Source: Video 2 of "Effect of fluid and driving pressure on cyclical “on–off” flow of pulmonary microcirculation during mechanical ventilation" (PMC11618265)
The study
The authors induce acute respiratory distress syndrome (ARDS) in anaesthetised New Zealand White rabbits by saline lung lavage, ventilate them at high or low driving pressure, and film the lung surface before and after fluid loading, at end-inspiration and end-expiration.

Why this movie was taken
It is an example from the high driving pressure group (pressure control 30 cmH2O, PEEP 0) before fluid loading (central venous pressure 2-4 mmHg), most likely at end-expiration. The file carries no label; if the file numbering is shifted by one, it is the end-inspiration clip of the same group. A handheld sidestream dark field microscope views alveoli and surrounding capillaries through a small hole in the right chest wall. Single greyscale panel, no dye; with this method blood generally looks dark because haemoglobin absorbs the light. Camera 30 frames per second, clips of about 10 s, about 1.1 µm per pixel, field about 0.73 × 0.55 mm. No clock or scale bar is visible in the frames supplied.

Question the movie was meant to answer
What do the alveoli look like, and how many capillaries around them carry flowing blood and how does it flow, at this phase of the breath?

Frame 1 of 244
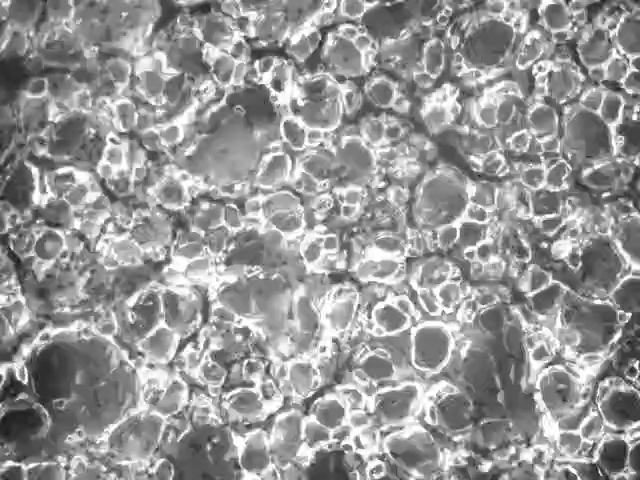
This is the surface of a living rabbit lung, where subpleural alveoli exchange gas with blood in a capillary mesh spread through their thin walls. Surfactant normally lowers surface tension so that small alveoli stay open at low pressure, while capillary flow depends on the balance of arterial, venous and alveolar pressures. Saline lavage washes surfactant out, so alveoli tend to collapse or flood, and with PEEP 0 nothing above atmospheric pressure holds them open once a breath ends. The low central venous pressure also leaves little pressure to keep capillaries filled. The clip asks which vessels still carry moving blood in this state.

The airspaces are now very unevenly aerated: a few remain wide, the largest roughly 120 µm across, among crowds of rounded spaces only about 20-50 µm wide. Their bright rims probably mark air-liquid interfaces, which scatter light strongly. This patchwork fits a surfactant-poor lung, but it does not give the phase of the breath: the wide spaces could be the ones that stay open when pressure falls, or ones overstretched or merged while pressure is high. Some of the smallest circles could be bubbles trapped in residual lavage fluid. Dark, branching channels run between the alveolar groups and probably contain blood; many are more than 10 µm wide, so they are likelier small arterioles or venules than capillaries. Fine capillaries are hard to trace on the walls, and one still frame cannot show whether any blood is flowing.

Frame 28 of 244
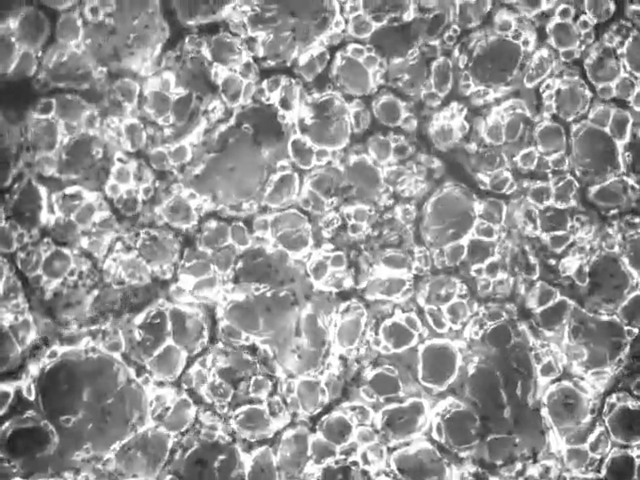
Blood is flowing through the broad dark vessel, roughly 30 µm wide, between the largest airspace and the small alveoli beside it. Its grainy texture rearranges from frame to frame several times more strongly than the neighbouring walls, and the grains slide along the vessel axis, from the end beside the largest airspace toward the wide dark end. That is how clumps of red cells in a particulate stream should behave. The apparent speed is about 0.1 mm/s, though compression and the frame rate make it a rough figure. At that width it is an arteriole or venule, and a stream this slow fits a lung with little venous pressure behind it. The other dark channels stay evenly dark, which could mean packed, steadily flowing blood or stalled blood. Flow in the wall capillaries remains unresolved.

Over this interval of about 0.9 s, the airspaces neither open nor collapse. The large and small ones keep their neighbours while the whole surface slides about 20 µm together, probably from the heartbeat or the handheld probe. No breath is visible, which fits a pause at one phase of the breath.

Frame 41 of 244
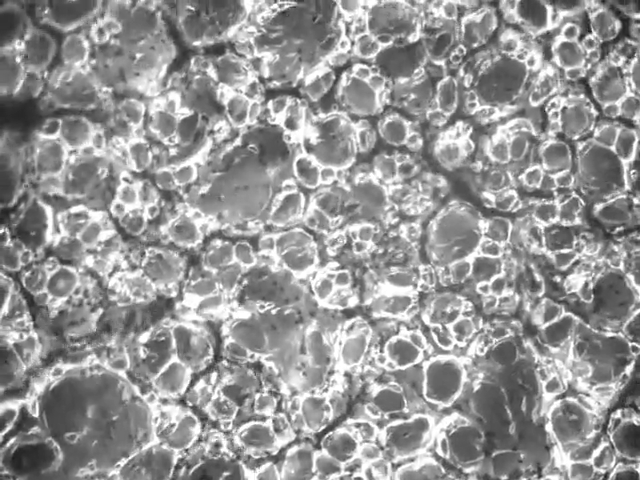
Blood keeps flowing through the broad vessel beside the largest airspace. Its grains still slide toward the wide dark end, at roughly 0.15 mm/s over these 0.4 s, while the adjoining alveolar walls keep their pattern. The stream is therefore directed and not a mere flicker, although the speed is approximate.

Red cells also seem to cross the face of the wide grey airspace in the upper middle of the lung surface. A dark speck about the size of a rabbit red cell starts near one rim and moves roughly 20 µm across the face, toward a second speck that stays put. Another speck travels along the lower part of the same face. Single cells passing at intervals through a nearly empty capillary sheet would look like this; particles drifting in the liquid lining are possible. On the pale airspace further to the upper left, by contrast, the specks keep their places around a bright fleck, so those look stalled or fixed.

The alveoli neither open nor collapse: their outlines and neighbours persist as the whole surface shifts roughly 20 µm in several steps, with no sign of a breath.

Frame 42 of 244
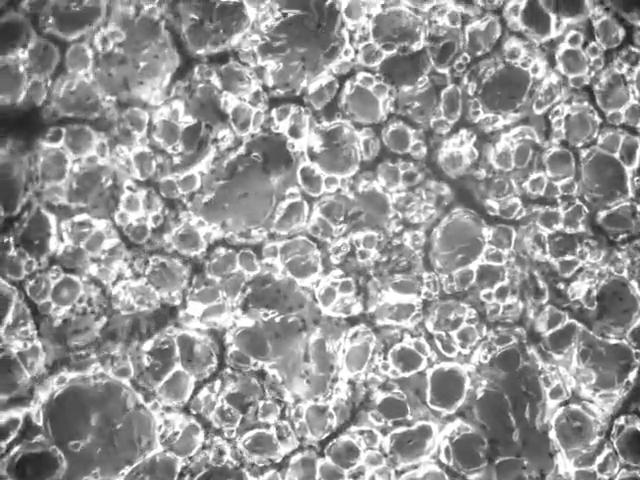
The lung surface slides about 10 µm in one frame (about 0.03 s), carrying open airspaces, crowded small spaces and dark vessels together. The alveoli keep their shapes and neighbours, so this is bulk movement and not recruitment or collapse. At roughly 0.3 mm/s it is probably a heartbeat or a jolt of the handheld probe; the start of a breath is less likely without visible expansion.

The broad vessel keeps its crosswise streaks through the jump, and one frame adds no evidence on its flow.

The slide does separate two kinds of speck on the wide grey airspace in the upper middle. The stationary speck moves with the rim, so it belongs to the lung. The travelling one ends up about 4 µm closer to it, continuing the way it was already going. Part of that gain could come from the sideways component of the slide if the particle is not firmly attached to the tissue. A red cell advancing through a sparse wall capillary remains my preferred reading, with a loose particle in the surface liquid as the alternative.

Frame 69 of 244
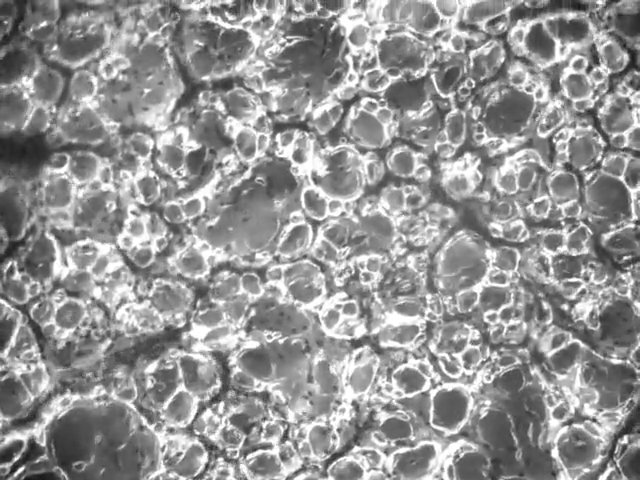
Capillaries now show moving blood. Around a small group of alveoli just beyond the three-chambered alveolus that borders the broad vessel, narrow beaded lines about 6 µm wide curve and branch between the bright rims, and their dark grains creep along them at roughly 20-50 µm/s, also in moments when the surface is nearly still. Another thin line near the pale airspace in the upper left carries grains in nearly the opposite direction at a similar pace. Two opposed directions cannot come from the common drift, so these are red cells passing slowly through wall capillaries. A plausible speed for healthy lung capillaries is some ten times higher.

The broad vessel keeps flowing toward its wide dark end, now at roughly 70 µm/s and so slower than before. On the pale airspace itself, the dark specks keep their places around a bright fleck, as stalled cells, debris or fixed features would.

The alveoli neither open nor collapse as the surface drifts about 25 µm. It has, however, become about 4% shorter along the direction of drift since the start, with its width unchanged, so the tissue is probably bunching as it drags against the probe.

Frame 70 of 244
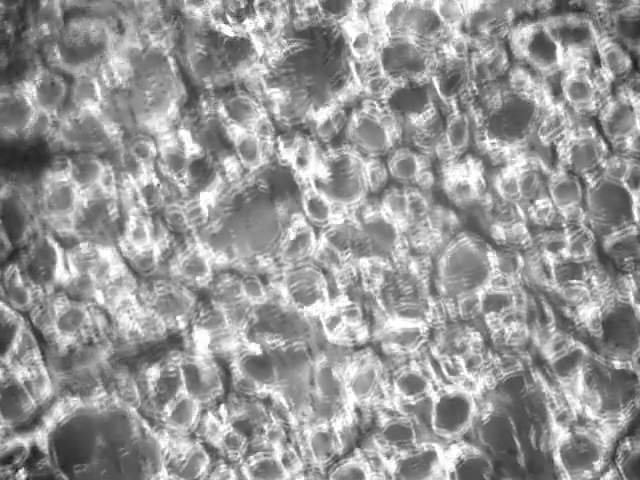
The lung surface is jolted again, sliding roughly 5-10 µm in about 0.03-0.07 s, with airspaces and dark vessels carried together. Their rims now appear doubled or tripled, as expected if tissue moves while the image is captured. The wide airspace in the upper middle and the small alveoli packed around it keep their neighbours, so this is neither recruitment nor collapse. As before, a heartbeat transmitted through the lung or a slip of the handheld probe is probable; two such jolts cannot establish a rhythm.

The red cell specks over the pale airspaces mostly blur out, and the beaded capillary lines do too, so their loss does not mean flow stopped. Short crosswise bands now also appear over several airspaces, where no large vessel runs. Crosswise streaks alone are therefore no sign of flow, because surface motion can produce them. The evidence for flow in the broad vessel rests instead on grains sliding along it in the preceding frames.

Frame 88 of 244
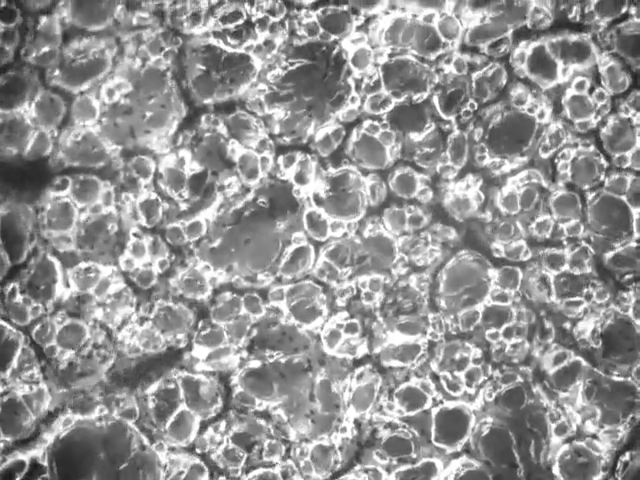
Red cells keep creeping through the capillaries around the alveolar group beyond the three-chambered alveolus, at roughly 30-50 µm/s, once the jolt has passed. Similar slow movement is visible in the thin lines beside the pale upper-left airspace. Perfusion is therefore present but sparse: only a few capillary paths show it, while most of the surface shows none.

The broad vessel beside the largest airspace still changes its grain several times more than the neighbouring walls, but its steady sliding along the axis is now hard to read. Dark and pale patches hold their places for many frames and then shift. That fits slow, interrupted flow, although compression may hide fast or faint movement.

Dark specks on the pale upper-left airspace return in the same places around a fixed bright fleck, so they are stalled cells, debris or fixed features.

The lung surface settles within about 0.1 s, and then drifts roughly 15 µm in small steps. Small airspaces packed inside shared outlines neither merge nor pop; they could be narrowed alveoli or stable bubbles in lavage fluid.

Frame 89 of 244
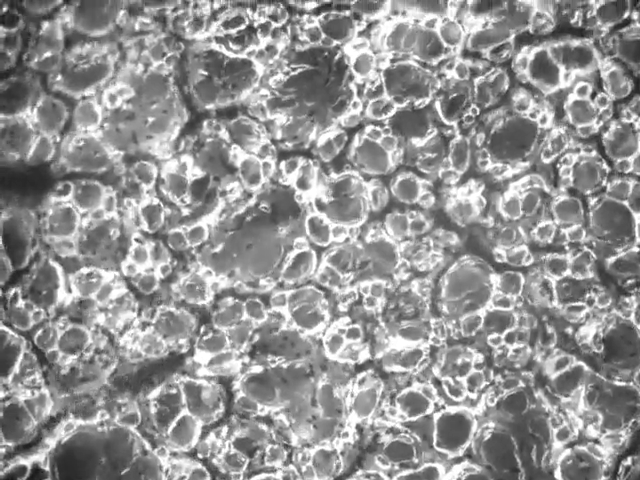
The lung surface slips again, about 5-6 µm in 0.03 s, and the airspaces travel together with the dark vessels between them. Wide airspaces and the packed small ones keep their sizes and neighbours, so lung volume does not visibly change. A transmitted heartbeat or slight probe movement remains the probable cause.

The slip shows where one dark speck lies. On the wide grey airspace near the centre, an isolated speck moves by the same amount and in the same direction as a bright fleck in that airspace and the surrounding rims. It is therefore carried by the lung, not stuck to the probe window, which I had raised as an explanation for specks elsewhere. It could be a stalled red cell, surface debris or a fixed tissue feature; a slowly moving cell would also look fixed over 0.03 s. This interval adds no evidence of capillary flow, and it is too short to judge flow in the larger vessels.

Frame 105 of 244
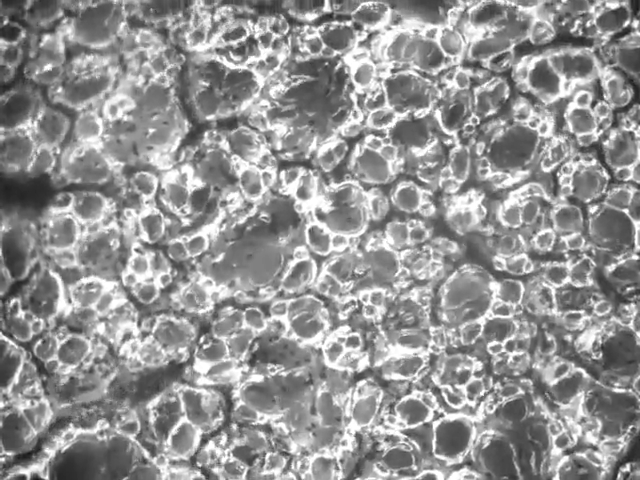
Red cells continue to move slowly through wall capillaries. The thin line that curves between the small alveoli beside the pale upper-left airspace carries grains along it at roughly 20-90 µm/s, and the branching lines beyond the three-chambered alveolus carry theirs at about 30 µm/s. Over the wide faces of the open airspaces almost nothing moves, so blood reaches only some of the capillary bed.

On the pale upper-left airspace, several dark specks travel with the bright fleck and keep the same arrangement around it, even though cells are passing close by. These are stalled cells, debris or fixed tissue features.

The broad vessel beside the largest airspace keeps re-forming its grain, but no direction can be read now. Its dark stretch and adjoining paler stretch stay in place, so that contrast probably reflects vessel depth, focus or a lasting difference in red cell content.

The lung surface drifts about 10-13 µm over this 0.5 s, mostly within 0.2 s early on, and then nearly settles. No alveolus opens or collapses, but the surface is now about 6% shorter along the drift than at the start.

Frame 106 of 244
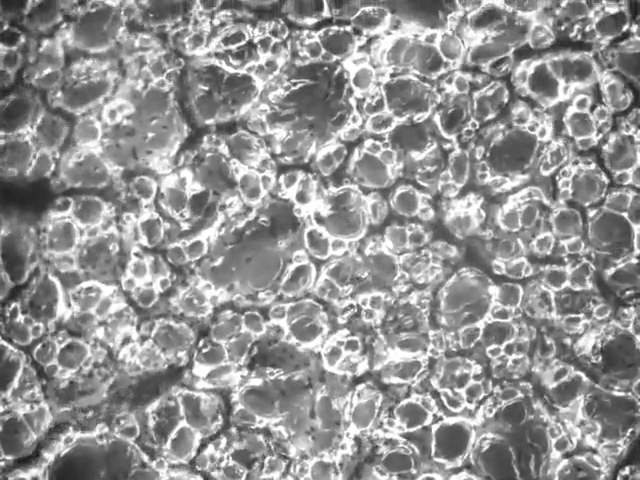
The red cell-sized specks on the pale upper-left airspace ride with the lung as its surface slips about 4-5 µm in 0.03 s. Several keep their spacing from one another and from the bright fleck to within a micron or two, so they belong to the tissue or its surface and are not stuck to the probe window. Red cells moving at about 0.5 mm/s, a plausible lung capillary speed, would cover some 15 µm in this time. Cells creeping at the pace seen in the nearby wall capillaries would cover only 1-3 µm, so a single step cannot tell these specks from very slow cells; their long persistence around the fleck is the better sign that they are stalled, debris or fixed features.

Alveoli, packed small spaces and dark vessels keep their shapes and neighbours, so there is no recruitment or collapse; a heartbeat or probe slip remains the likely cause. One frame step adds nothing reliable about flow in the larger vessels.

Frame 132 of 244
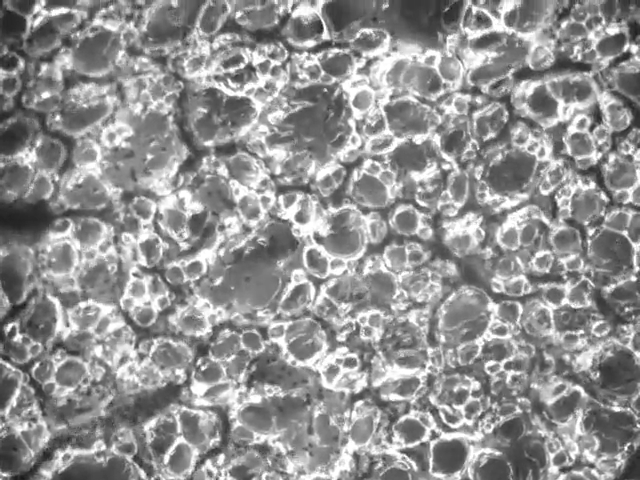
Red cells still stream slowly through the capillaries at the upper left. Around the small round alveolus beside the pale airspace, grains move along the narrow line between the rims at roughly 30-70 µm/s, leaving continuous tracks for more than 20 µm. On the pale airspace next to them, several red cell-sized specks travel with the tissue and keep their arrangement, so moving and motionless elements lie within tens of micrometres of each other. That is patchy perfusion, if the specks are cells.

The broad vessel beside the largest airspace keeps churning, without a readable direction. A wide vessel at the left edge, roughly 30 µm across, narrows abruptly into a channel about 10 µm wide between alveoli. Both stay dark with no pale gaps passing, so they probably remain blood-filled despite the low venous pressure, but I cannot tell packed flow from stasis.

About 4.4 s have passed without a visible breath, so ventilation was probably held for filming. The surface drifts about 20 µm over these 0.9 s in four small steps roughly a quarter of a second apart, a spacing that fits a rabbit's heartbeat.

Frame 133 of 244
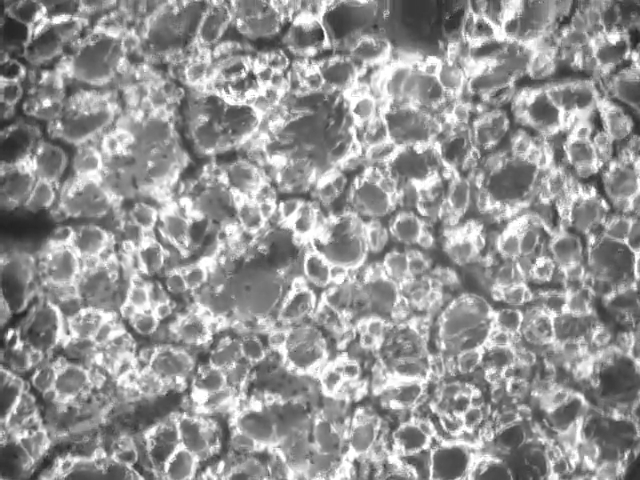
The lung surface slides another 8-10 µm in about 0.03 s, carrying wide alveoli, clustered small airspaces and dark vessels together in one direction, so no alveolus opens or closes. Some fine walls within the small clusters, including those around the wide dark airspace right of centre, briefly fade or merge. They probably only smear with the movement, because the clusters and shared outlines stay in place.

Smaller slips included, the recent steps have come about 0.2-0.3 s apart, and an anaesthetised rabbit's heart typically beats every 0.2-0.35 s. The heartbeat therefore probably triggers many of them. Tissue pushed by a heart alone should swing back, however, and this surface mostly does not, so each beat may be freeing lung that is already being dragged past the handheld probe.

The wide vessel at the left edge and its narrow continuation stay dark and move with the tissue, so both probably remain blood-filled. The specks and capillary lines at the upper left blur too much to follow, so this interval says nothing new about capillary flow.

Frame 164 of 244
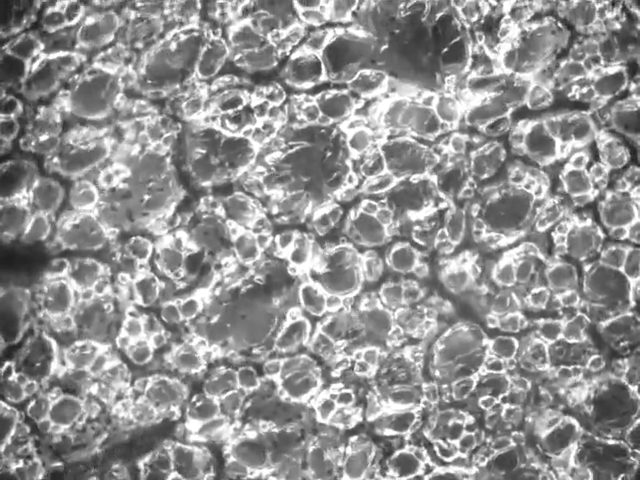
Capillary blood keeps moving, slowly, around the small alveoli beside the pale upper-left airspace. Grains pass along the curved line between their rims at roughly 20-50 µm/s and can be followed for most of this 1.0 s. Other thin lines near the left edge move similarly. The specks on the pale airspace itself, and the isolated speck on the wide grey central airspace, hold their places to within a few microns, so they are stalled cells, debris or fixed features.

The lung surface advances about 35 µm in repeated pulses of 4-8 µm, roughly 0.25 s apart, which fits heartbeats acting on tissue that is already sliding. About 5.4 s have passed without a visible breath. No alveolus opens or collapses, but the surface is now about 10% shorter along the drift than at the start and no narrower across it. Deflation should shrink both directions, so bunching against the probe is likelier.

The fine walls around the wide dark airspace right of centre sharpen again within about 0.2 s, which supports my reading that they had smeared rather than ruptured. These small spaces are therefore stable partitions or bubbles.

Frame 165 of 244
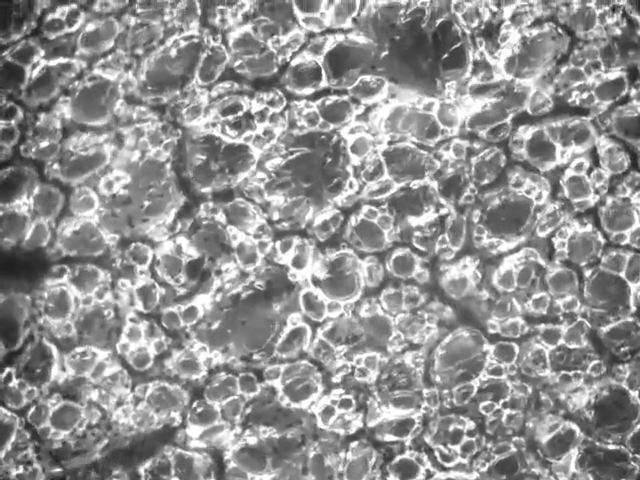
The lung surface makes another abrupt slip after its pulsed advance, about 6-7 µm in 0.03 s, with no sign of a breath. Wide alveoli, the small airspaces clustered beside them and the dark vessels between them all shift together, so nothing is recruited or collapses. A heartbeat or probe movement remains the likely cause.

Red cell-sized specks in several places behave the same way: one on the dim airspace left of centre and two along the lower edge of the large dark airspace near the top move with the surrounding tissue. They therefore belong to the lung, which extends the earlier finding beyond the pale upper-left airspace. Stalled cells, debris or fixed features would all fit, and cells moving as slowly as those in the nearby capillaries cannot be excluded over one frame.

The interconnected channels stay dark and probably blood-filled, but this step cannot show whether that blood is flowing.

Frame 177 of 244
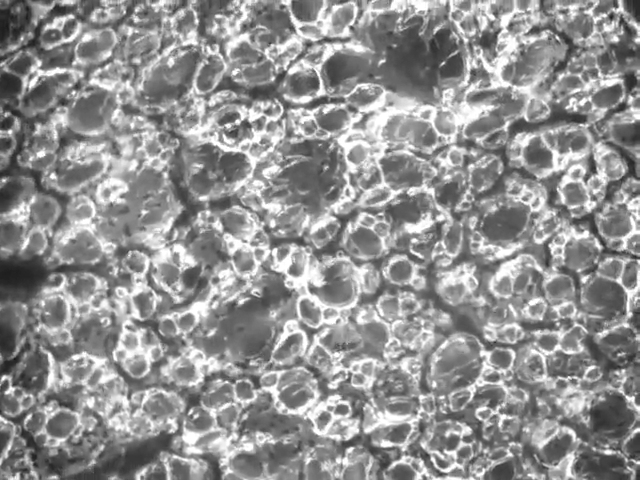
Red cells still pass along the capillary line around the small alveoli beside the pale upper-left airspace, at roughly 50 µm/s during these 0.4 s. On the airspace itself, several dark marks keep their places around the bright fleck as they ride with the tissue, so they still look like stalled cells, debris or fixed features. Blood is moving beside this alveolus while little or nothing moves across its face.

No breath is visible after about 5.9 s. The lung surface shifts sideways by 2-3 µm within the first 0.1 s, then advances roughly 10 µm in steps. The upper left travels about 2-3 µm farther than the lower right, so neighbouring alveoli crowd slightly together along the drift. With no airspace opening, that fits tissue bunching against the probe better than inflation.

On the wide central airspace a darker zone begins to spread from the rim on its lower side. The other airspaces keep their brightness, so this is probably a change in the local air-liquid surface or in its tilt.

The vessel along the pale airspace stays continuously dark, with no pale gaps passing. Steady packed flow and stasis would look alike.

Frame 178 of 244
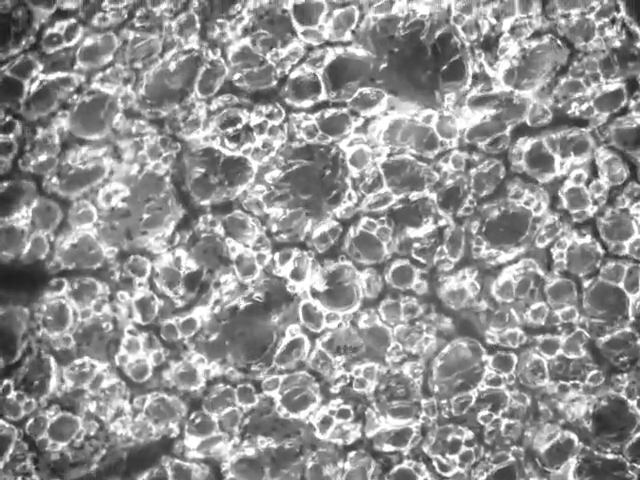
The lung surface slips again, about 5 µm in 0.03 s, with no sign of a breath. Wide alveoli, the small airspaces packed against them and the dark vessels between them shift together by nearly the same amount across the whole surface, so nothing is recruited or collapses. This quick slip is a rigid movement, unlike the slower advances in which neighbouring alveoli crowd together. A transmitted heartbeat is a likely trigger.

A red cell-sized speck on the large dark airspace near the top keeps its distance from a nearby bright fleck and the adjoining rims to within about a micrometre. The cluster of dark dots near the broad vessel also roughly follows its surroundings. Both therefore belong to the lung: stalled cells, surface debris or fixed features fit, and very slow cells cannot be excluded.

The vessels stay dark and probably blood-filled, but a single step cannot show whether that blood is moving.

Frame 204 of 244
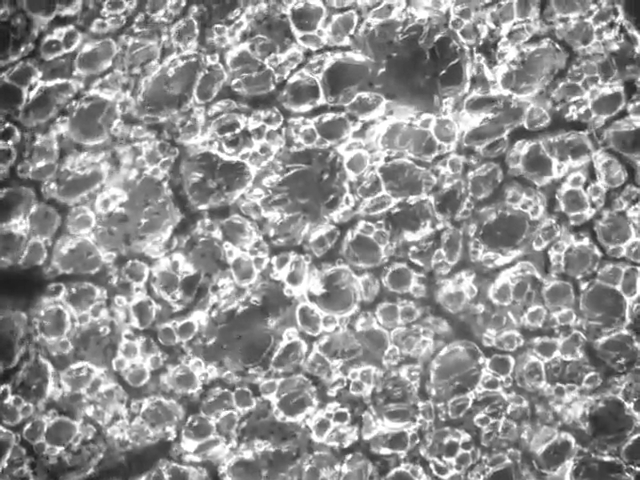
Capillary flow at the upper left persists and looks slower. Grains still creep along the curved line around the small round alveolus beside the pale airspace, now at about 30 µm/s, in a stretch when the surface is nearly still; tissue movement therefore cannot produce it. The specks around the bright fleck keep their arrangement through the same quiet stretch, so they do not take part in this flow. A thin bright crescent inside the round alveolus keeps its place too, probably as a stable fold or reflection at its air-liquid surface.

The face of the wide central airspace darkens further, as a sharply bounded dark zone extends from its lower rim. Other airspaces keep their brightness, so a general fall in illumination is unlikely. The air-liquid surface there may be changing curvature or tilt, or liquid may be shifting beneath it.

No breath is visible after about 6.8 s. The surface moves only about 5-6 µm over this 0.9 s, mostly in one early shift that is 1-3 µm larger on the left than on the right. No alveolus opens or collapses.

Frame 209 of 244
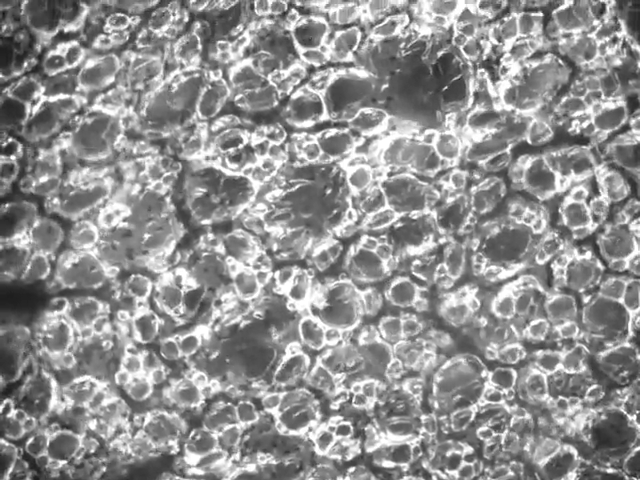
The lung surface slips again, with about 7 s passed and no visible breath. Most of this roughly 17 µm displacement, about 12 µm, comes within 0.03 s, the largest single step so far; a slight recoil of about 3 µm and a slower advance follow. Wide alveoli, the small spaces clustered on them and the dark vessels between travel together and keep their outlines and contacts. Since even this jolt neither widens the airspaces nor pops the thin partitions, it is probably a probe slip or transmitted heartbeat, not the start of inflation. The small spaces are evidently stable against brief movement, whether they are narrowed alveoli or bubbles in residual lavage fluid.

The wide central airspace becomes darker with the jolt, as though its face now meets the light at a new angle; a shift of liquid in it is possible.

On the pale upper-left airspace, dark specks move with the bright fleck. Some look darker and more elongated afterwards, but focus or compression could do that. Less than 0.2 s with a jolt in it is too short to judge the slow flow in the capillaries beside them. The larger vessels stay dark and probably blood-filled, with flow and stasis indistinguishable here.

